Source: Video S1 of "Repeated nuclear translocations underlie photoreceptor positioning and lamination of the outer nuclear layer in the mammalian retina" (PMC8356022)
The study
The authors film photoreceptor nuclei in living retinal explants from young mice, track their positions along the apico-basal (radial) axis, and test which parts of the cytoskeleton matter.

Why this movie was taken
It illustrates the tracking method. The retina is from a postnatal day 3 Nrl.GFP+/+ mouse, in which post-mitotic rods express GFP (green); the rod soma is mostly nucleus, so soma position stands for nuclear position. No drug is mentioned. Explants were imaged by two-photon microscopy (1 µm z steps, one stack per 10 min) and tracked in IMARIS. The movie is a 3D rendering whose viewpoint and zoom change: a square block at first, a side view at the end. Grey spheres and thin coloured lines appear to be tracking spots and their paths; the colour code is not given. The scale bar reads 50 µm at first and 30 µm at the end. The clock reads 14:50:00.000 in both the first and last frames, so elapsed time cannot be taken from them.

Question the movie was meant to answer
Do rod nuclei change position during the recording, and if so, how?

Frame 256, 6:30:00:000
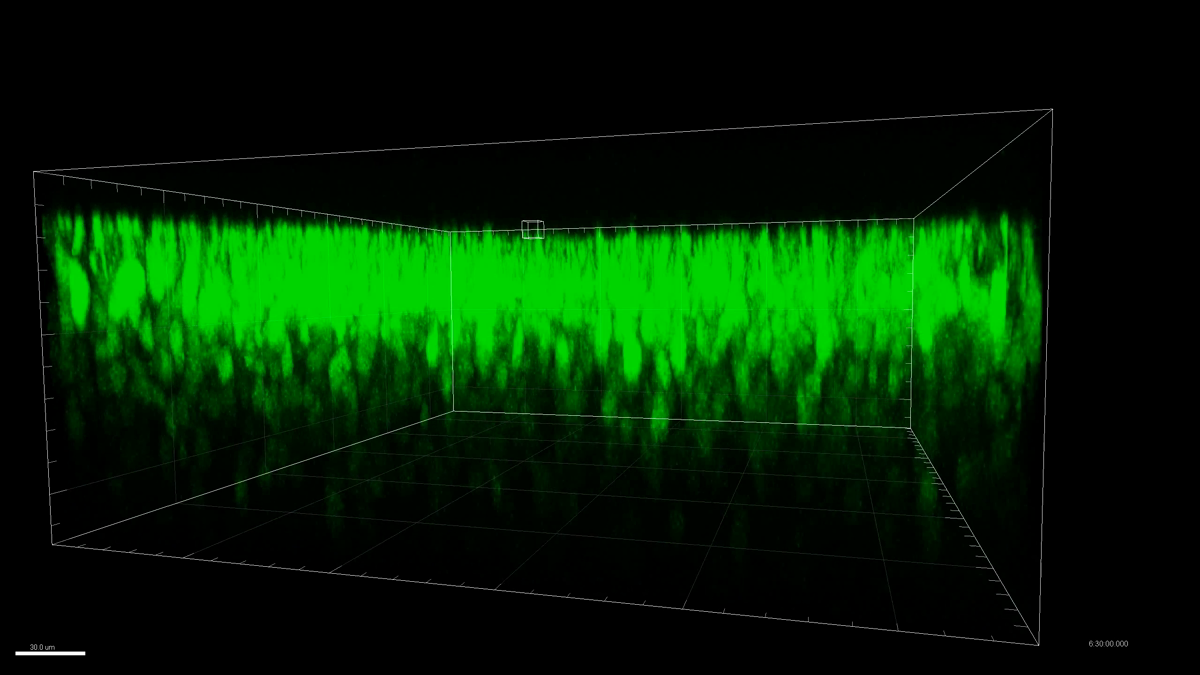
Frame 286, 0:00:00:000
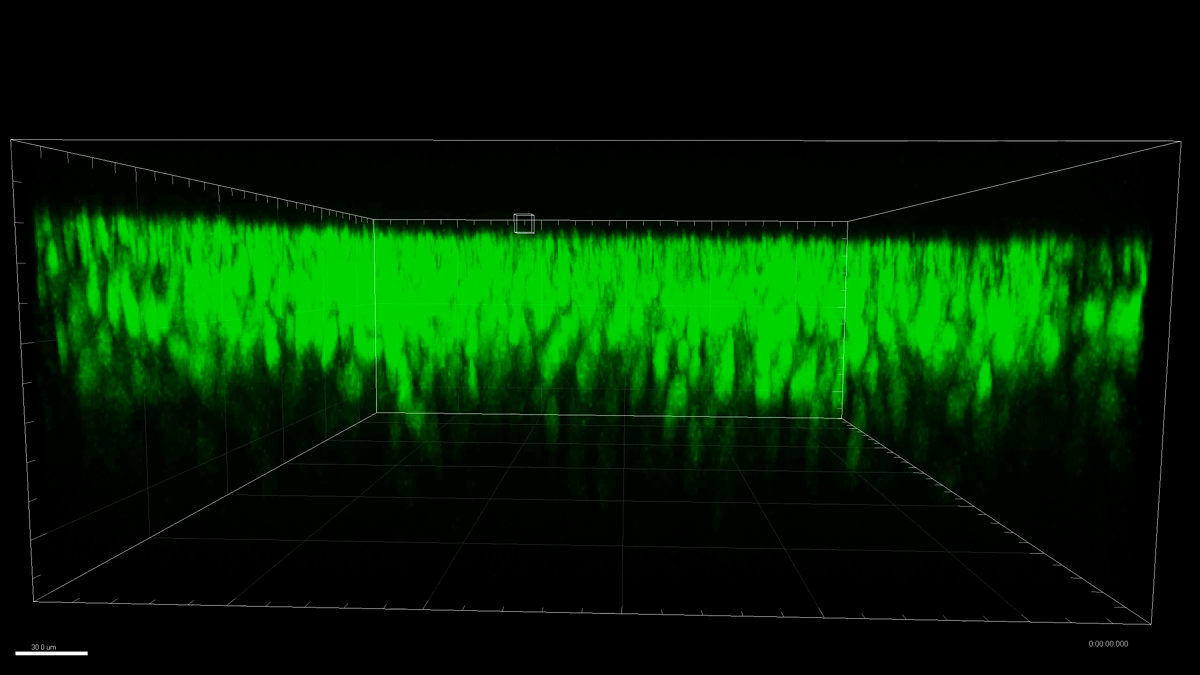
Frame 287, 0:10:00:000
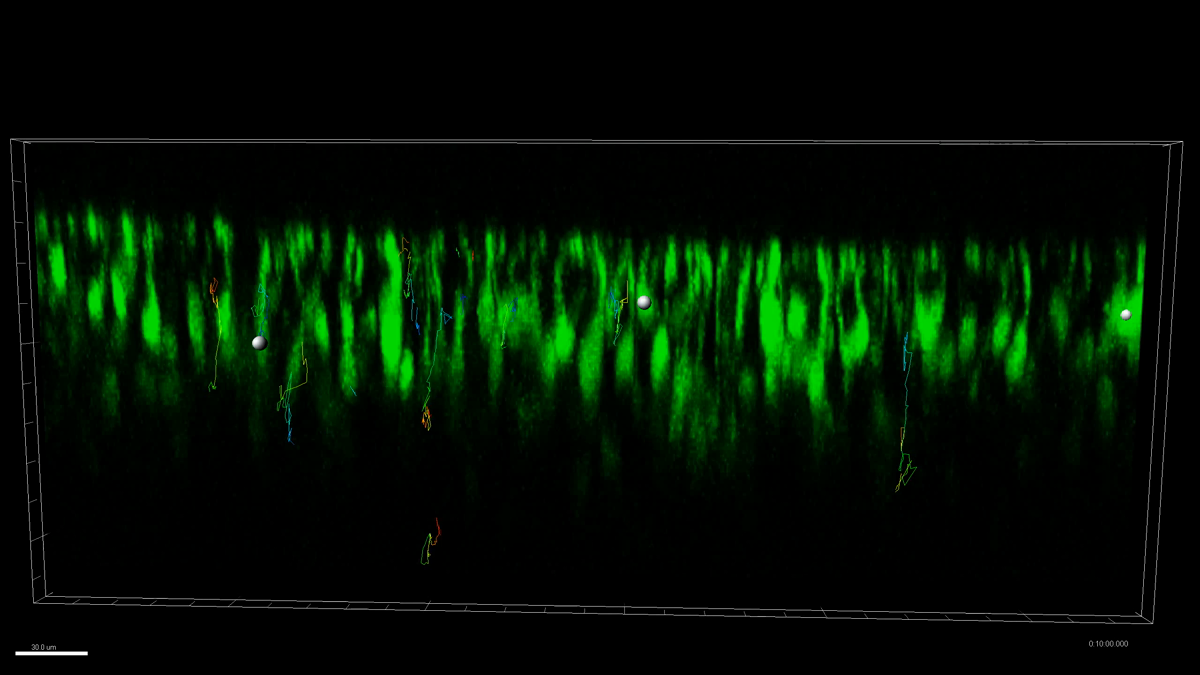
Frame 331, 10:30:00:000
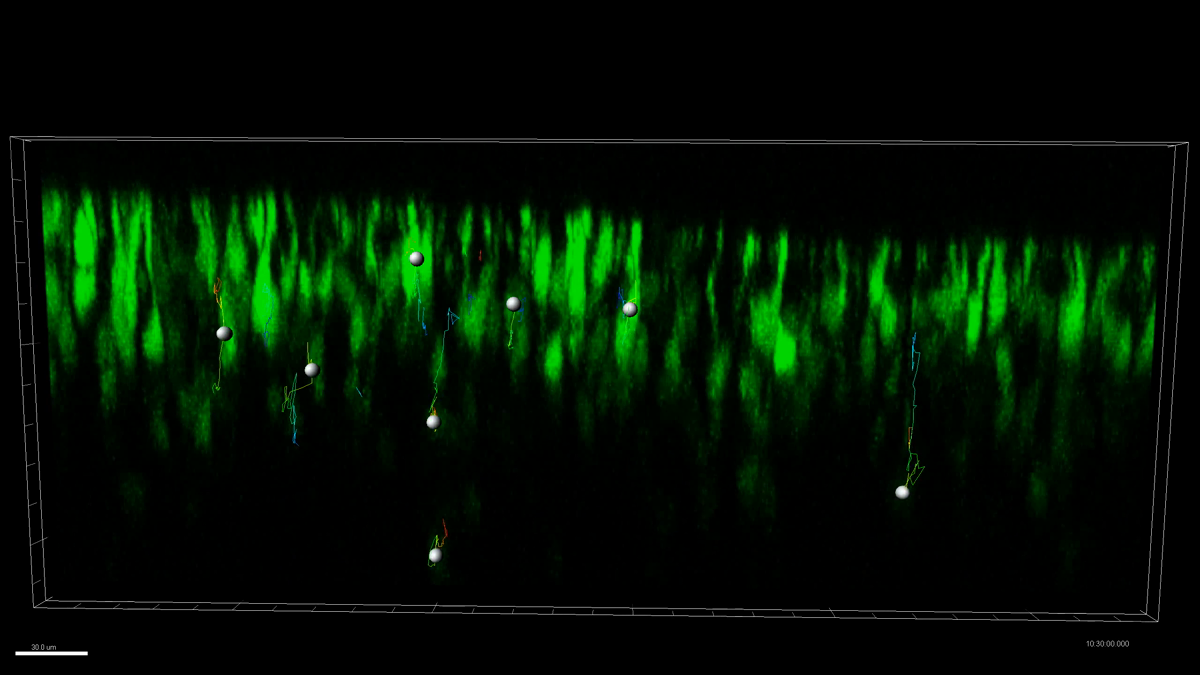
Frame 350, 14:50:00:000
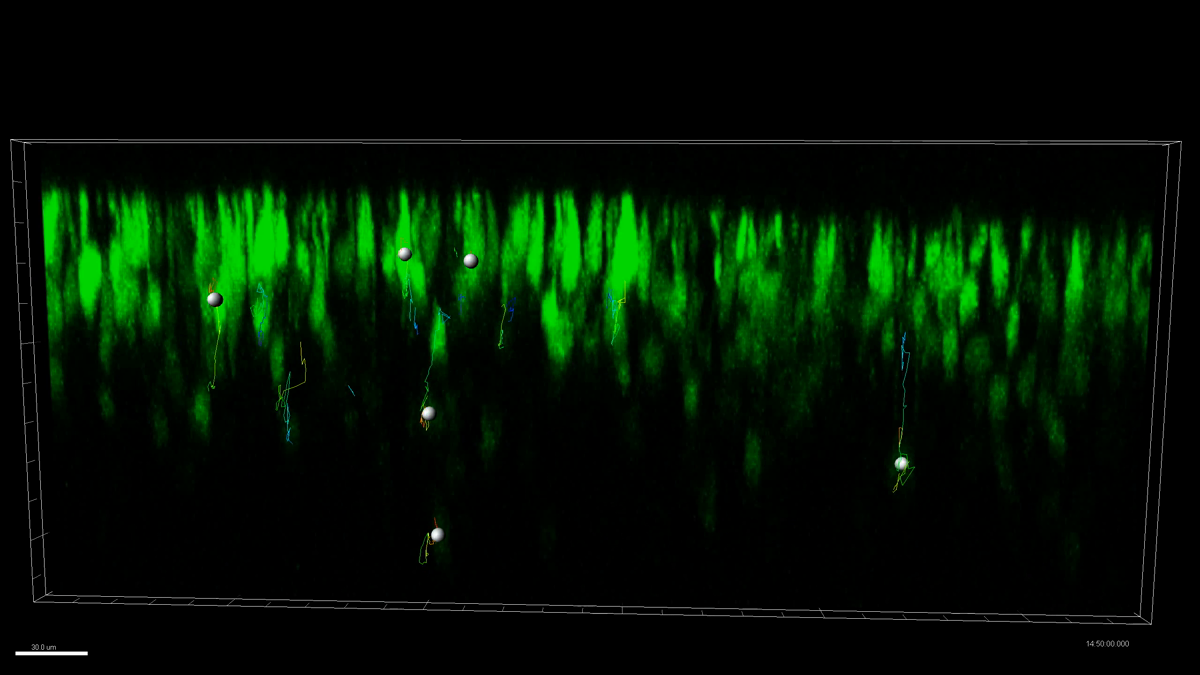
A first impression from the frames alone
Long basal runs are as fast and straight as the apical ones. Both nuclei leave the band for the basal zone by about 25-30 µm, along nearly straight radial paths, in a few hours. My notes put the fast phases at roughly 12-14 µm per hour in either direction. If basal movement were only slow passive displacement by crowding neighbours, as proposed for basal nuclear drift in other pseudostratified epithelia, slower and more diffusive paths would be expected. Other tracked nuclei hold nearly the same depth meanwhile, so tissue flow does not explain the runs. Inference: some post-mitotic rods may have an active basal mode, or release stored tension quickly, for example when an apical attachment or motor engagement is lost.

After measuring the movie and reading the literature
Steady basal runs, slower than rapid apical jumps
Two tracked rod nuclei in the newborn mouse retina slide steadily about 16-31 µm away from the outer surface in about two and a half hours, but this is several times slower than the fast outward jumps, and the source paper already measures such slides.

What could not be tested comes first: soma identity in raw stacks, and any force. The movie cannot say whether basal movement is active. One of the two nuclei, the central one, has no visible soma under its spot, and after correction it falls short of the paper's basal criterion (12.6 µm in 2 h).

Newborn rods keep an apical process while their nuclei travel radially. The first reader saw two nuclei leave the rod band and argued that their runs are as fast and straight as apical ones, hinting at an active basal mode.

The runs are there, in 2 of 2 named nuclei. I read the clock and followed the spots. The scale bar is unreliable because the volume is in perspective; box ticks, taken as 10 µm, give about 4 px/µm (inferred). The far-side nucleus then moves 26-31 µm in 2.5 h (10.5-12.3 µm/h), and the central one 16-20 µm in 2.3 h (6.4-8.1 µm/h), from tissue-corrected to raw. Both are nearly linear. Spots share jitter with the tissue (0.7-0.8), perhaps not fully corrected, but other nuclei move apically meanwhile.

Equal speed is true only of the tracks displayed. Here the best apical hour is 8.7-12.8 µm in four tracks against 13.0 and 7.9 µm basally, which favours the first reader. None of these apical moves is the rapid kind (10 µm in 30 min). Against three rapid phases in Videos S2 and S5 (33-65 µm/h), three basal runs in S3 and S5 reach 12-15 µm/h: 0 of 3 match. These windows were hand-picked and not drift-corrected. The paper's population agrees: in Figure S3A, MSD at one hour is about 680 µm2 for rapid apical and 35 µm2 for basal (by eye).

The source paper already holds this: basal counts and the statement that no comparably fast basal group exists, all events in Figure 1G, curved basal MSD, and Video S3 as an example.

Mechanism is open. Curved MSD and the blebbistatin effect allow an active contribution. Basal MSD also looks lower under ciliobrevin D, which fits displacement by apically moving neighbours, but also a dynein role or general drug effect. Basal tracks are selected by net displacement, so straightness is weak evidence (inference). The authors prefer passive displacement, and zebrafish crowding models still need intracellular stochastic forces.

Verdict: real and already measured; equal speed reflects which few tracks were shown; an active mode is possible but not supported here.

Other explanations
(1) Drift makes the runs: 0.04. Shared jitter is real and possibly under-corrected, but 16-30 µm remain and C and F move the other way. (2) Spot switch: A 0.05 (dim soma under spot); B 0.2 (no visible soma in slice); authors state tracks were manually verified. (3) Active basal mode as a contributor: 0.15-0.2. For: basal MSD is quadratic, which Methods call 'indicative of active and/or directed movement', and it rises above non-directional motion in Fig S3A; blebbistatin lowers the basal coefficient; demecolcine trend p = 0.077. Against: no fast basal group; basal MSD is also lower with ciliobrevin D than with DMSO in Fig S3 (about 15-40 against 70-105 µm2 at 100 min, by eye), as expected if basal motion follows neighbours' apical moves, though a dynein role in basal motion or a general drug effect would fit too. (4) Lost apical attachment or tension release: not testable here; displaced dynein-knockdown cells typically keep attachment.

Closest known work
Nearest, opened: PMC8356022 (source): same cells, age and basal runs, with speed and MSD; reports basal as slower, contradicting the equal-speed claim. Next, opened at passages: PMC7538155: zebrafish retinal progenitors; crowding model of basal drift needing stochastic intracellular forces; differs in species and in dividing cells. Abstract only: PMC3465324, LINC disruption displaces cone nuclei; PMC2791877, mostly stochastic nuclear motion in zebrafish retina. A recalled zebrafish paper on bidirectional photoreceptor migration was searched for and not found; a lead only. LEFT AS NEW: nothing beyond two individual track speeds.

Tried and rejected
Scale bar as ruler: set aside for the box ticks, whose 10 µm value is inferred. Drift as the whole cause: rejected. Equal speed: holds among slow tracks in the slice, fails against 3 of 3 rapid apical phases in S2 and S5. Automatic apical edge was noisy in S3 and failed in S5 (constant), so those runs are uncorrected; S2-S5 scales come from their own 10 µm bars, read as 18 px for the run speeds. Run windows in S2, S3 and S5 were chosen from the plotted traces, so they are illustrative, not a sample. Deep-window image shift was too dim, often zero. The dynein-inhibitor movie was not tracked and supports no claim.

